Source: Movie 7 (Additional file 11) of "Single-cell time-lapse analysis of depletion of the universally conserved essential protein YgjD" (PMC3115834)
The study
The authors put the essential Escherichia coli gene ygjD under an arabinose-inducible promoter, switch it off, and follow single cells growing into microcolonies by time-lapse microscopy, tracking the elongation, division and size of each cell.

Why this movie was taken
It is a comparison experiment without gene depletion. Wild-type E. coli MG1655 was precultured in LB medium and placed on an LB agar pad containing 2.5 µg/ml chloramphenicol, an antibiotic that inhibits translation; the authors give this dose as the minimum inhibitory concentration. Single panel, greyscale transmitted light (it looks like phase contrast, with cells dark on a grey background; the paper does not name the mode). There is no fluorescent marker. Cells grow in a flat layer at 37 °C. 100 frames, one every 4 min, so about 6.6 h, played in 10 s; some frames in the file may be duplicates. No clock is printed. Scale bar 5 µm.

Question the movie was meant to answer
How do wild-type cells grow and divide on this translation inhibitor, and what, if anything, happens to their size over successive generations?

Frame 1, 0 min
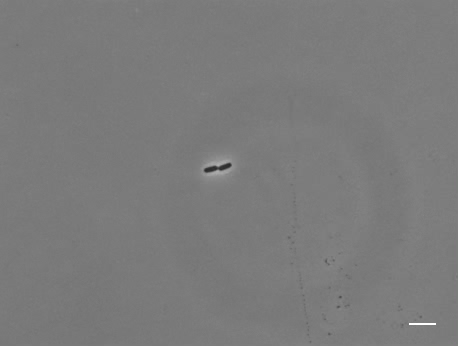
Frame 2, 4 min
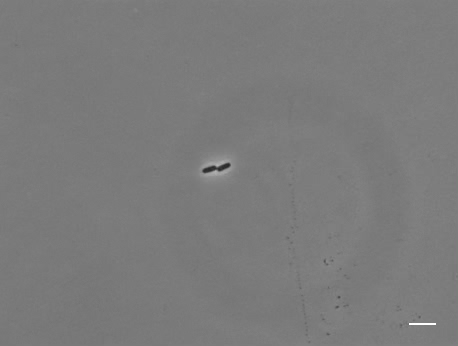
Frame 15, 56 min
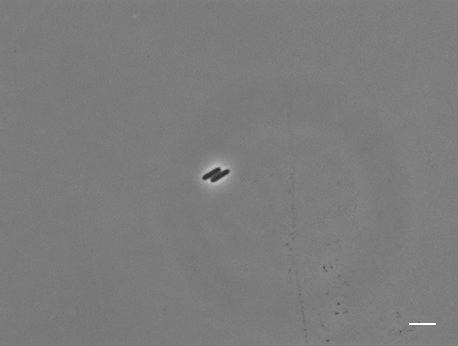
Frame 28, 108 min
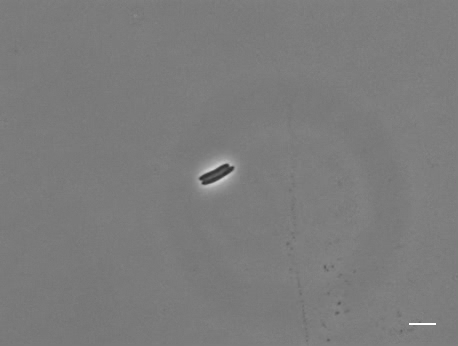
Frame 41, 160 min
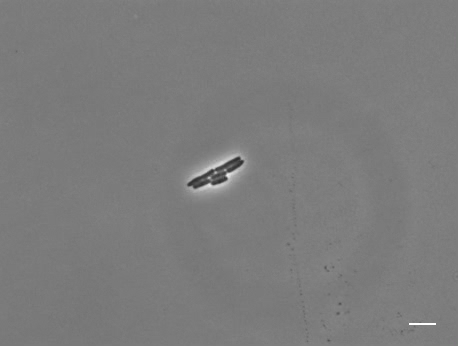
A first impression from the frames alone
Division stalls more than elongation, then two division rounds are compressed together. In the frames, both sisters grow from about 2.5 to 7.5-8.3 µm without a visible septum. They divide at 124-136 min, and two of the four daughters divide again by 152 min, barely 20 min after birth, while growth doubles in about 55-60 min. A second round much shorter than the mass doubling time implies that the first delay left extra replicated chromosomes or division potential in store. Established knowledge: FtsZ and other division proteins must accumulate to a threshold, and replication rounds already under way can finish when translation is limited. Inference: a sudden block lets replication or wall growth run ahead while a short-supplied division protein lags, and division then catches up. The background does not predict this overshoot, but both sisters share one history, so this is close to a single event.

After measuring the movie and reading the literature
Delayed first division, then quick follow-up divisions
In one colony on a growth-slowing antibiotic, both sister founder cells grew well past the first-division length seen in four comparison colonies before dividing, and three of their four daughters divided again within about half an hour, a pattern the authors plotted but, in the text read, did not discuss.

What could not be tested comes first: there is one chloramphenicol colony, no same-day drug-free control and no FtsZ or DNA label. Cause and mechanism are therefore inferred from one founder family.

The description holds. Both sisters grow without visible constriction for about two hours and split at about 124-132 and 136-140 min, when 8.3-9.1 µm long. Three of their four daughters split at 152, 152 and 160-164 min. The fourth waits until 180-188 min. The colony doubles in about 57 min during that stretch, so three of four second cycles are shorter than a mass doubling.

Four of four other movies show no such overshoot. First divisions fall at 4.6-5.8 µm on glucose, 5.1-6.1 on arabinose, 4.5-5.0 on kanamycin and 5.7-7.0 in the depletion strain. The last value narrows the gap, and the excess is anywhere from 1.2- to 2-fold by my lengths.

The first reader's inference is only partly supported. Remeasured as filled area, doubling shortens from 87 min to 62, 57, 46, 41 and finally 37 min. This corrects my earlier dark-pixel plateau, which missed pale interior cells. The overshoot thus occurs while growth accelerates. In nutrient upshifts, accelerating growth is known to delay division and raise added size while ribosomes are favoured. That this also happens here is inference.

The quick second round needs no stored chromosomes as such. Daughters of a nearly 9 µm cell start close to 5 µm, about the length at which wild-type cells on glucose or kanamycin pads first divide. Growing from 4.8 to 5.8 µm takes about 16 min, against 20-28 min seen. One measurement cuts against simple size correction: three of four daughters added only 1-1.4 µm, less than a strict adder would give. This leaves room for a prepared second division, since chloramphenicol stops replication initiation (abstract). The fourth daughter cuts against that in turn.

The paper already holds these data. Figure S4A plots generation 1 at about 9.8 µm near 120-132 min, three generation-2 cells near 148-160 min and one near 184, with later cells mostly near 6 µm. Drug-free MG1655 first divides near 6.5 µm in the same units. The text passages read say only that size did not decrease.

Verdict: a real, plotted but apparently undiscussed transient in one family, a new case of delayed division followed by size correction. Nearest opened paper is PMC10163005; what is left as new is the drug setting and the small added length in three of four daughters. Many labelled founders beside same-day drug-free pads would settle it.

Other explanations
1. Replication-based or pre-assembled second division (about 22%). For: three of four second-cycle cells added only about 2.1 authors' units against about 3.1 later (halving division lengths); chloramphenicol stops initiation (abstract of PMC7818497). Against: no DNA label, one family, the fourth daughter added about 3.6. It can act with the best reading. 2. Lag or preculture state unrelated to the drug (about 10%). For: slow early growth, small founder, no same-day control. Against: 4 of 4 other founders do not overshoot, though the largest comparison, 5.7-7.0 µm, narrows the gap. 3. Founder-specific rare filamentation (about 6%). For: both sisters inherit one mother; in the depletion colony two generation-2 cells reach about 12-15 µm and some descendants divide soon after. 4. Missed septa or scale error (about 2%): the authors' tracking gives the same times within about 8 min and the same relative sizes.

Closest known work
Nearest: PMC10163005 (opened by passages): during nutrient upshift division is transiently delayed and interdivision time and added volume overshoot as ribosomes are favoured. Same: delay and oversize while growth accelerates. Left as new: the setting is a translation inhibitor, in one founder family, with unusually small added length in 3 of 4 daughters. PMC6217170 (opened in part): FtsZ supply sets first division after starvation; no drug-shift transient in passages read. PMC4631207 (opened in part): steady-state size constant on sublethal chloramphenicol, threshold division-protein model; no transient. PMC7483510 (opened in part): chloramphenicol and RNA polymerase supply; no division data in passages read. Abstract only: PMC7818497, initiation stops on chloramphenicol; PMC5895768, large newborns divide sooner.

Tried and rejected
Repeated or spliced frames: none that matter. Scale: kanamycin (42 px) and depletion (25 px) bars differ and were corrected. Dark-pixel area after about 130 min: withdrawn, because filled area shows growth still speeding up. 'A short second round proves stored chromosomes': rejected as it does not follow. Length routine for partly overlapping sisters (before 44 min here, early control frames, depletion movie before about 30 min): not used. Steady-state comparison within the movie: not valid, because growth never becomes steady.

